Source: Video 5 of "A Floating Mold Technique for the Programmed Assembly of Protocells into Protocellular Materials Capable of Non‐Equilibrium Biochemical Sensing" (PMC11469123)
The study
The authors assemble proteinosomes (synthetic, cell-sized protein–polymer capsules, about 25 µm across; no living cells) into sheets called protocellular materials (PCMs), using a floating PTFE mold, and test whether linked protocells can communicate chemically.

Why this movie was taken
It tests a two-enzyme cascade in one circular PCM, 2 mm in diameter, made from a 1:1 mix of two protocell populations. One carries glucose oxidase (GOx) and is FITC-labelled (green). The other carries horseradish peroxidase (HRP) and is unlabelled. The PCM is in buffer with glucose (20 mM) and Amplex Red (0.5 mM) at 25 °C. By design, GOx uses glucose to make hydrogen peroxide, which HRP can use to turn non-fluorescent Amplex Red into resorufin (red channel). Left panel: epifluorescence view of the whole PCM, scale bar 500 µm. Right panel: a higher-magnification view, scale bar 100 µm; its exact imaging details are not available here. Playback is labelled 86x; no clock is printed.

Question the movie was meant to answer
Does red fluorescence change over time, and if so when and where, relative to the green protocells, the unlabelled protocells and the surrounding solution?

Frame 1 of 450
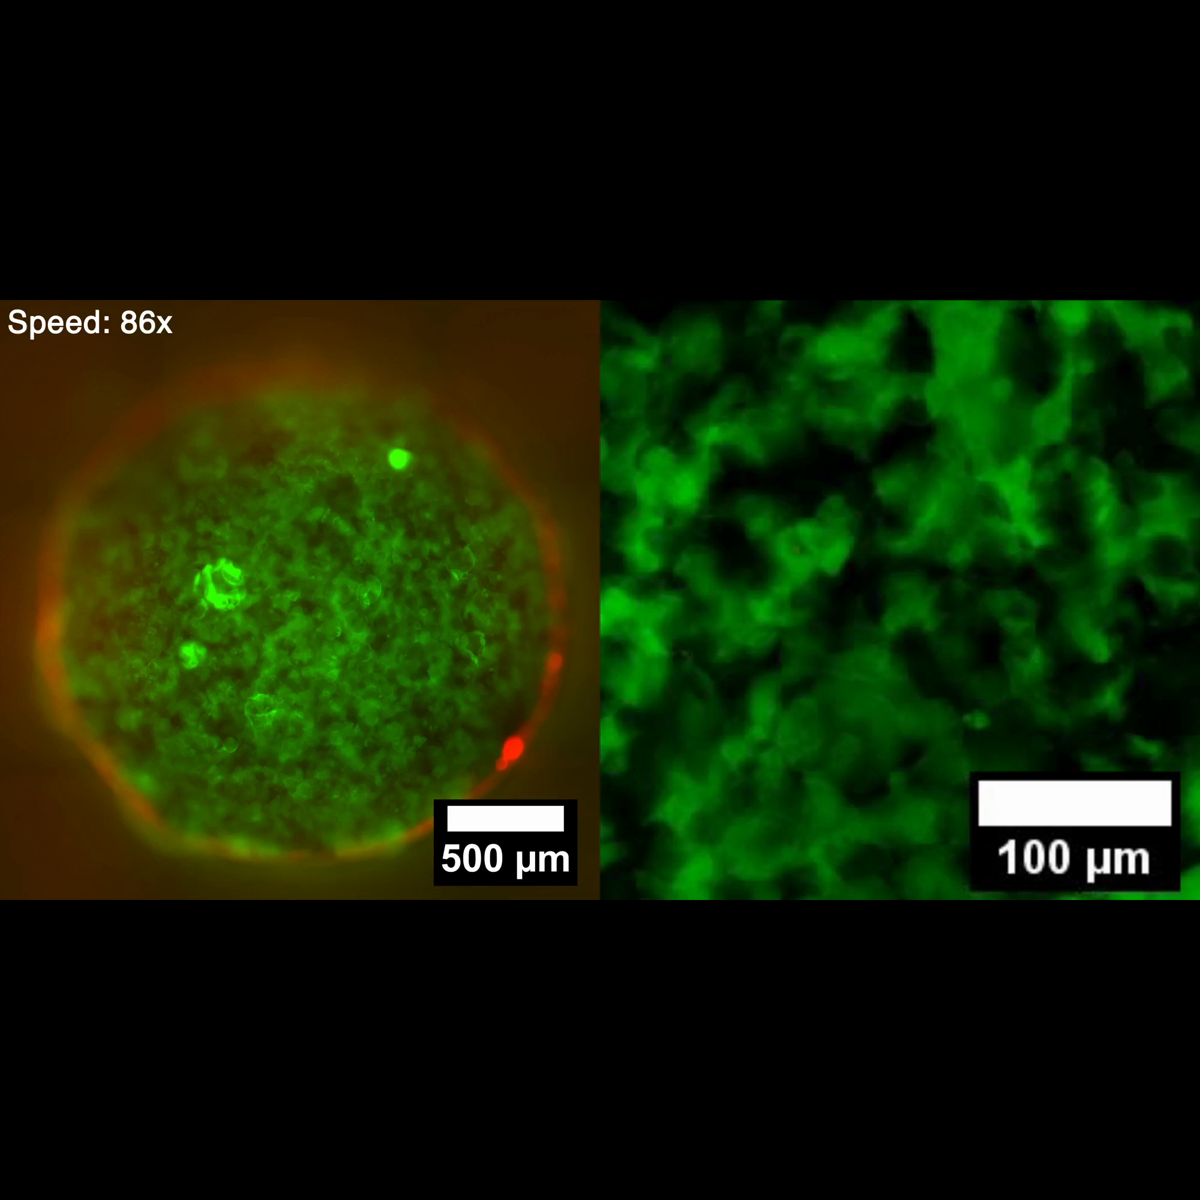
The protocellular material is a non-living tissue mimic: linked proteinosomes whose protein–polymer membranes, in related systems, hold enzymes in while letting small molecules through. Each population holds half of a pathway. GOx protocells should oxidise glucose, using dissolved oxygen, to gluconolactone and hydrogen peroxide; the peroxide must then leave and reach an HRP protocell, which spends it oxidising Amplex Red to resorufin. Resorufin therefore reports that a chemical message was both sent and received. Peroxide should cross one 25 µm protocell in under a second, so supply of glucose, oxygen and Amplex Red, or enzyme turnover, may set the pace more than the neighbour-to-neighbour hop.

At this point the cascade has produced no evident resorufin in the magnified region: FITC marks irregular clusters of GOx protocells, and the gaps between them are dark. HRP protocells probably occupy many of those gaps, but some may be empty or out of focus. The whole disc is likewise FITC-dominated inside, yet its rim, with one intense spot, already emits in the resorufin channel, above a weak signal from the surroundings. That could be early product where substrates enter first, or scatter and background emission at a thicker edge; one frame cannot distinguish these.

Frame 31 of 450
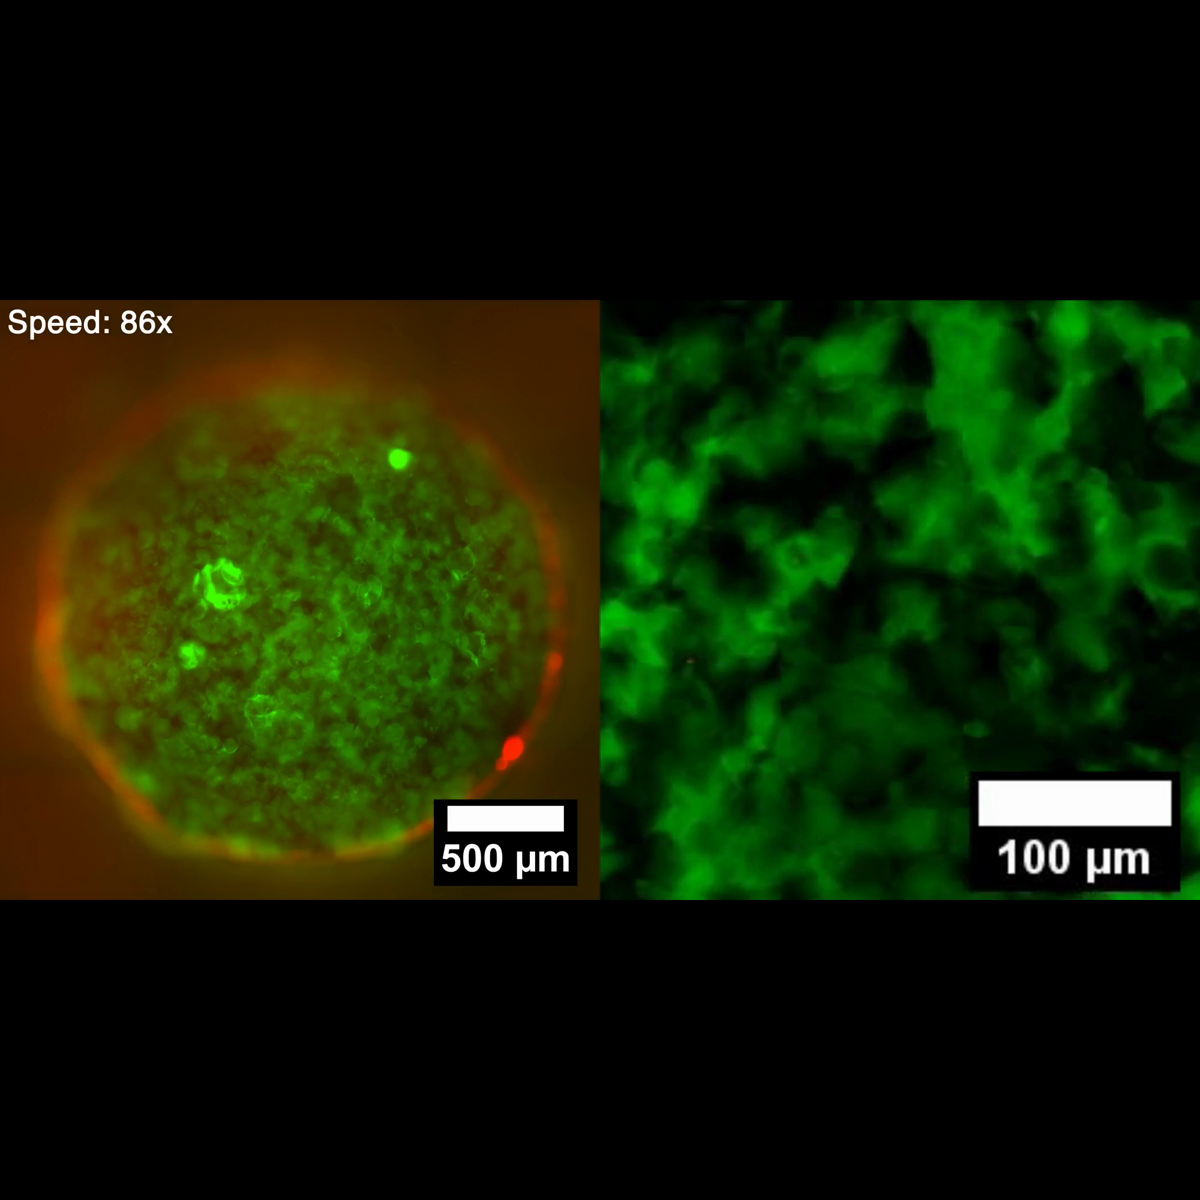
The cascade may already be producing resorufin, although the magnified region does not show it. Across the whole disc, resorufin-channel signal rises everywhere: by about 40% in the interior, 15% in the surrounding solution and 13% at the rim, while the disc's FITC hardly changes, so this is not a general brightening. The centre gains at least as fast as the outer interior, so no front moves inward. Substrates entering through the sheet's thickness would do that; so would dye in the solution above and below the sheet, which epifluorescence adds to the interior. Dye escaping from HRP protocells and Amplex Red oxidised outside them would look alike.

The gaps between GOx protocells in the magnified region stay dark, but that view reads close to zero everywhere in this channel. Low resorufin could lie below its display floor, so the darkness does not establish an enzyme lag. The intense rim spot is nearly saturated and cannot report a rise. One pinprick is far smaller than a protocell and is probably a particle. The GOx clusters keep their arrangement through a small early focus change, consistent with linked protocells.

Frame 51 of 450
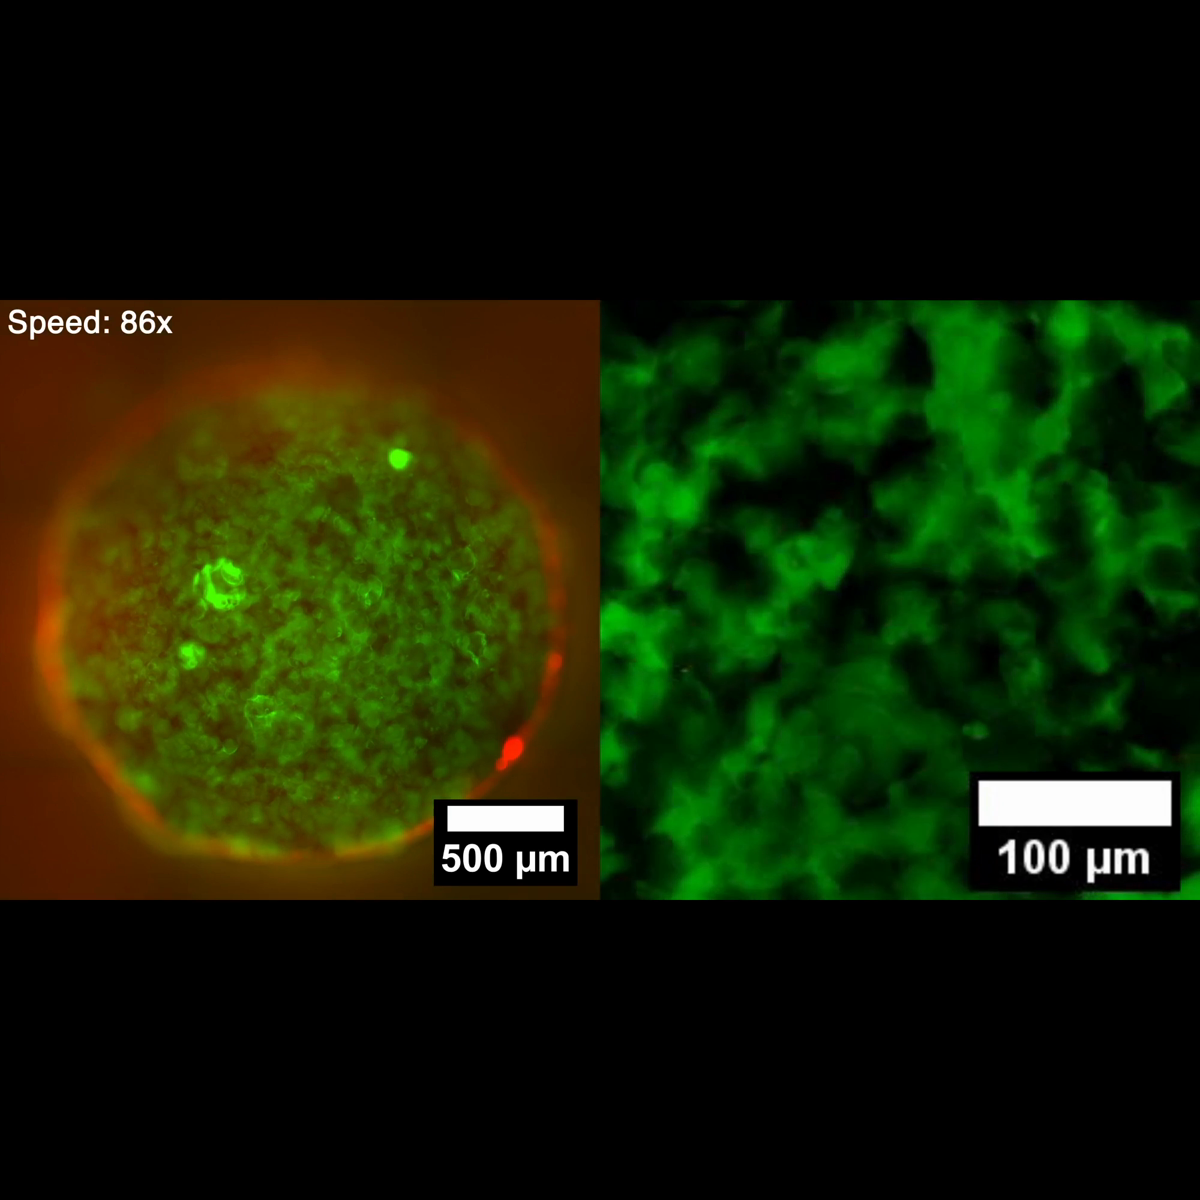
The cascade, or a side reaction, keeps adding resorufin across the whole disc: signal climbs by nearly equal steps in the interior and at the rim, and somewhat less in the surrounding solution. The interior is therefore not waiting for product that appears first outside. The gaps between GOx protocells in the magnified region still show nothing, most likely because that view is less sensitive or its display floor is higher.

HRP protocells could be making dye and losing it, since resorufin is small and could cross their membranes. Leaked HRP would also raise the solution signal, as would light: in other assays, illumination converts Amplex Red to resorufin autocatalytically once a little dye is present, generating peroxide as it does so (PMC7954804). Neither needs exchange between protocells. Epifluorescence also sums a deep layer of solution, so part of the interior's gain may belong to buffer above or below the sheet.

FITC shifts slightly in sharpness among the GOx protocells, probably from a small focus or height change, while their arrangement holds.

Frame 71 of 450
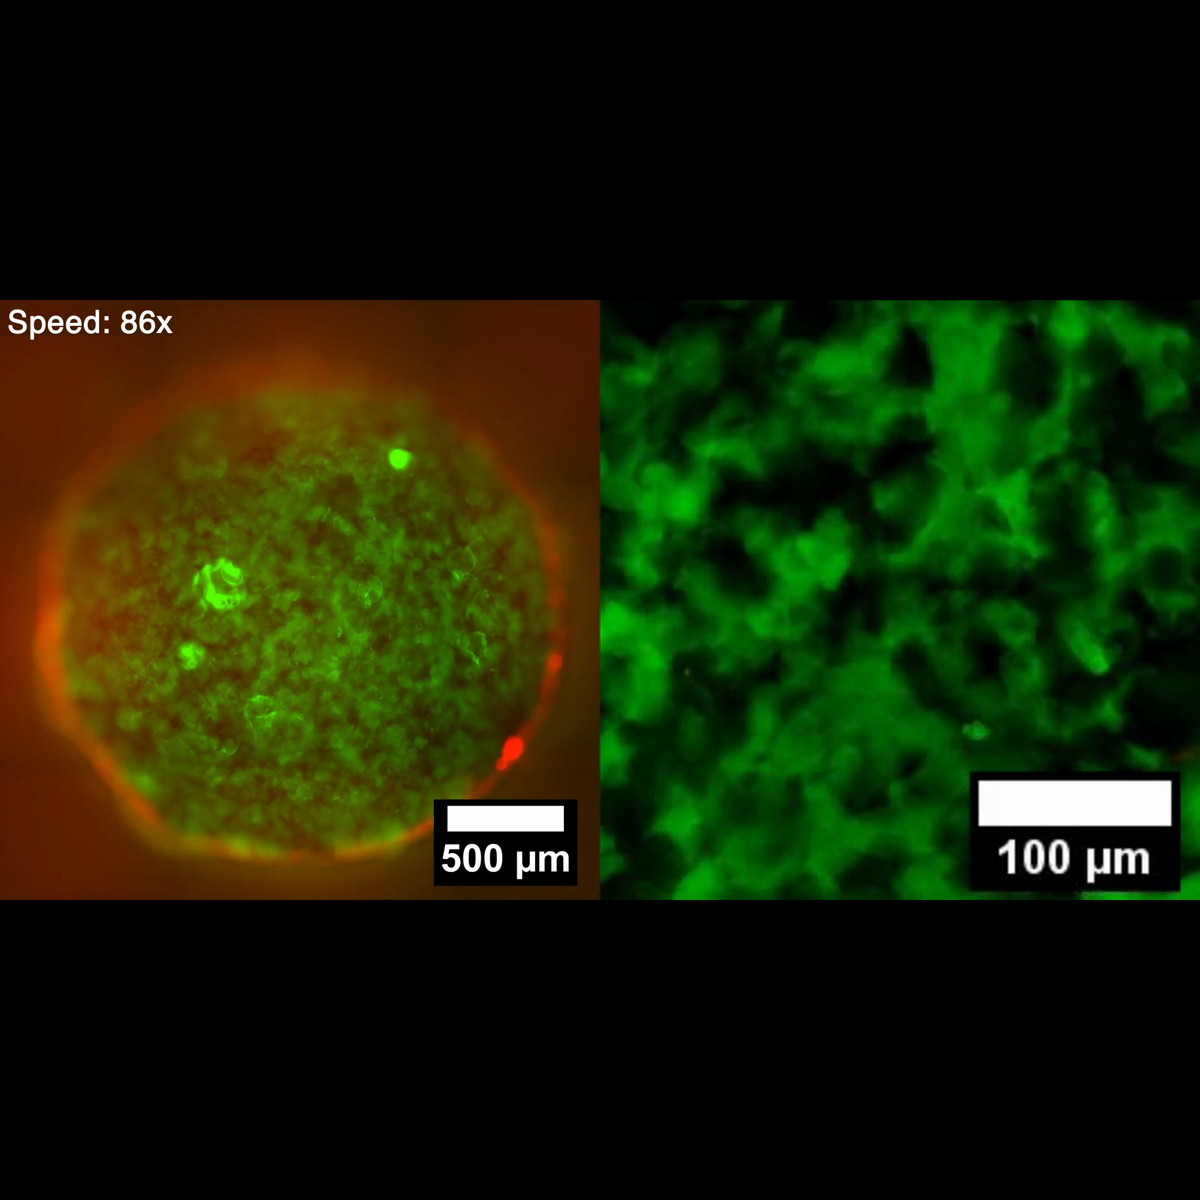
Resorufin keeps building up over the whole disc, with the interior and rim gaining about equally, the solution a little less, and no front between them. In the magnified region the gaps between GOx protocells still look dark, so either its resorufin lies below what that view displays, or much of the disc's interior signal comes from dye dissolved above and below the sheet.

Both are plausible. Free resorufin should diffuse across a 25 µm protocell in about a second, so HRP protocells would stand out only if they made dye quickly, or if their membrane or protein content held it back. Peroxide can also be lost to the buffer before an HRP protocell uses it. A gain shared by interior and solution fits such leakage, but it fits oxidation of Amplex Red in solution equally well.

Several GOx protocells sharpen without rearranging, part of a continuing small change in depth. It looks sudden only because each recorded view is held for ten frames, roughly half a minute of real time. A faint resorufin-channel trace at the edge of the magnified region is too weak to count as product.

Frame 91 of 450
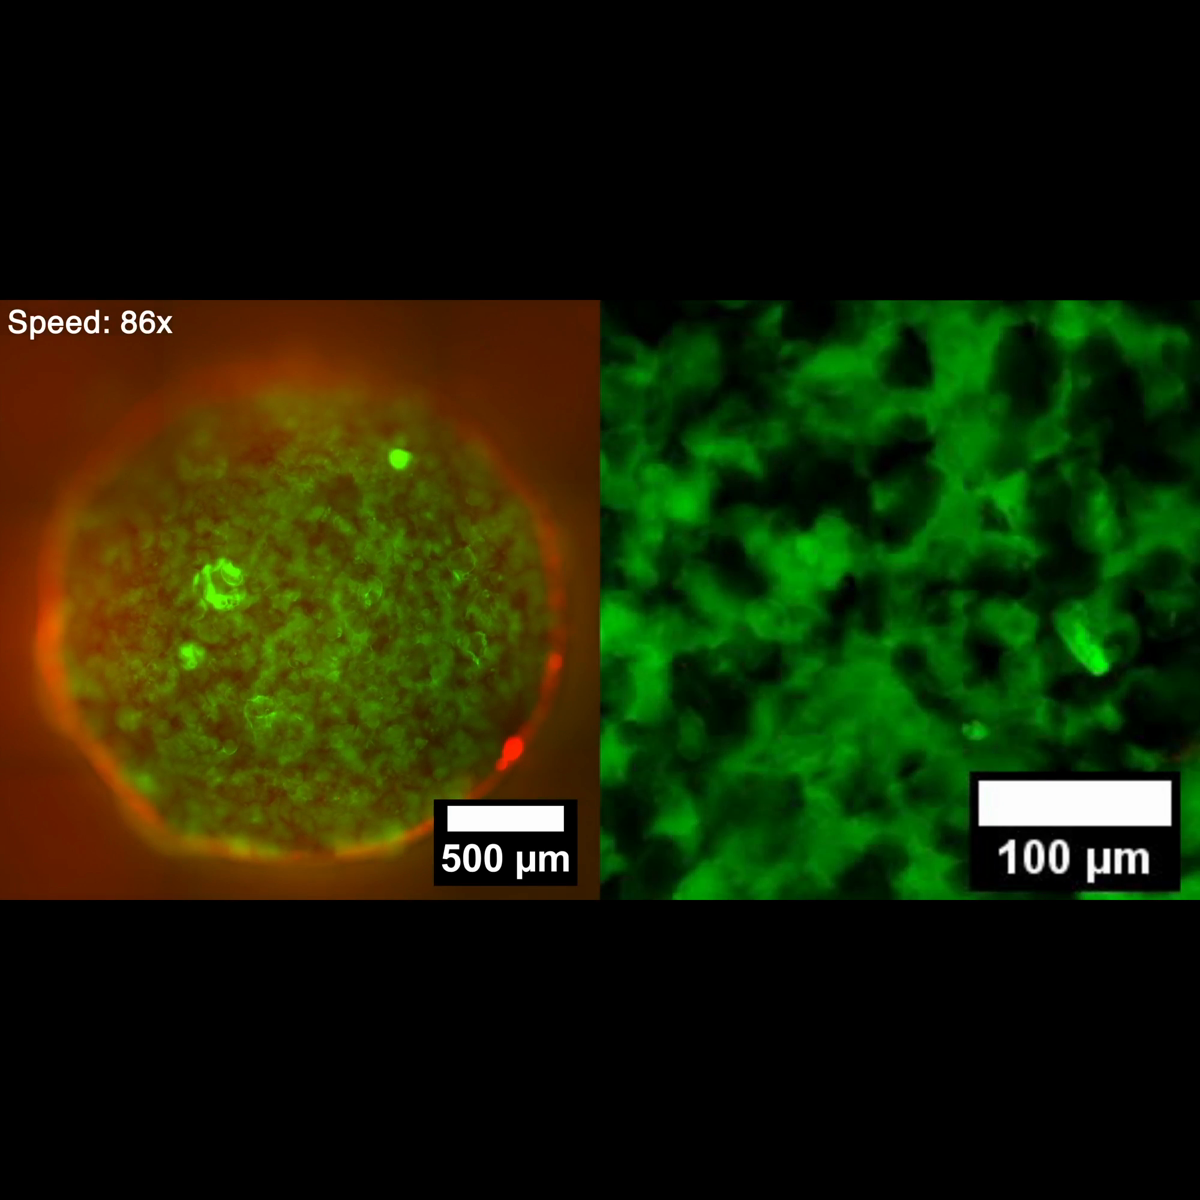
Resorufin continues to accumulate across the whole disc, and its interior, rim and surrounding solution all gain together. The pattern still shows no inward front, and that is informative about supply. If both faces of the sheet are open to buffer, glucose, oxygen and Amplex Red can enter through its thickness far faster than across its 1 mm radius, so product should appear nearly everywhere at once, as it does. Dye in solution over the sheet would give the same even rise. The gaps between GOx protocells in the magnified region remain dark, probably below that view's display floor.

GOx activity itself remains unseen, because peroxide is dark. Gluconolactone hydrolyses to gluconic acid, and acid dims FITC, but buffer would mask modest production; no general dimming appears in the magnified region. Instead, one elongated GOx-labelled structure gradually sharpens and brightens while its neighbours keep their positions and change much less, which suggests a local tilt or height change rather than chemistry.

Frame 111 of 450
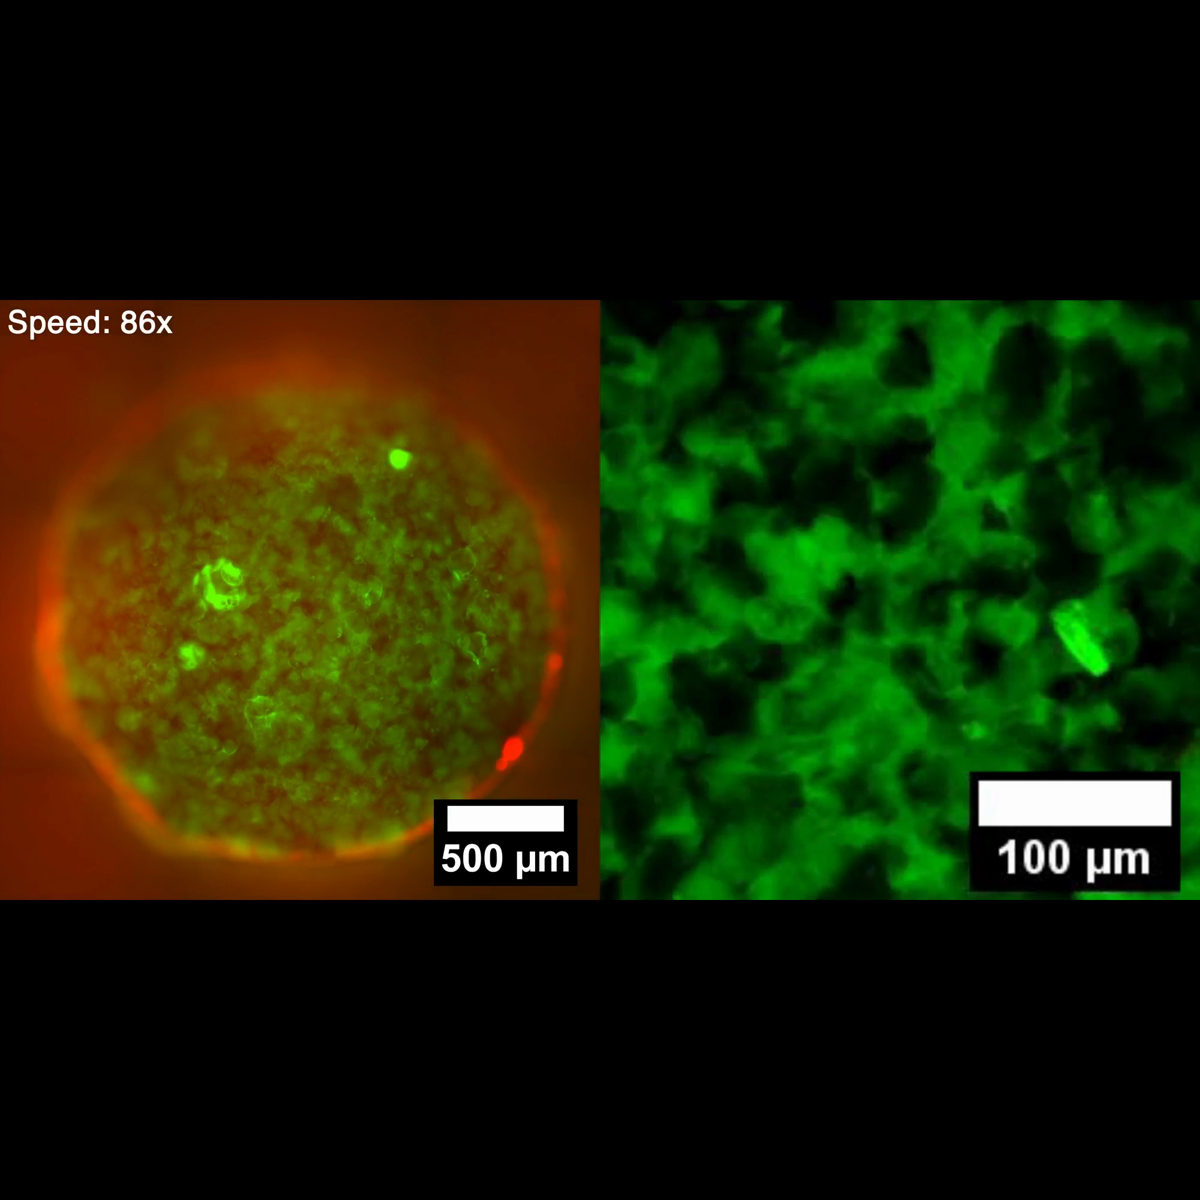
The disc keeps gaining resorufin in its interior, rim and surrounding solution, while the gaps between GOx protocells in the magnified region stay dark. If playback runs at 25–30 frames per second, about five to six minutes of recording have passed, and the disc's interior signal has more than doubled. Peroxide needs only seconds to cross a few protocells, so a magnified region that is chemically silent would be hard to reconcile with that rise unless the interior signal were mostly dye in overlying solution. More plausible is resorufin below the magnified view's display floor, with loss of dye to the buffer keeping it dilute.

The elongated GOx-labelled structure keeps sharpening and brightening, now showing fine texture beside a faint rounded outline, while a small bright body nearby fades. These opposite changes among fixed neighbours support a gradual height or focus change over altered GOx chemistry. The structure may be a folded protocell membrane, where stacked FITC-labelled protein would look bright. The linked network otherwise holds.

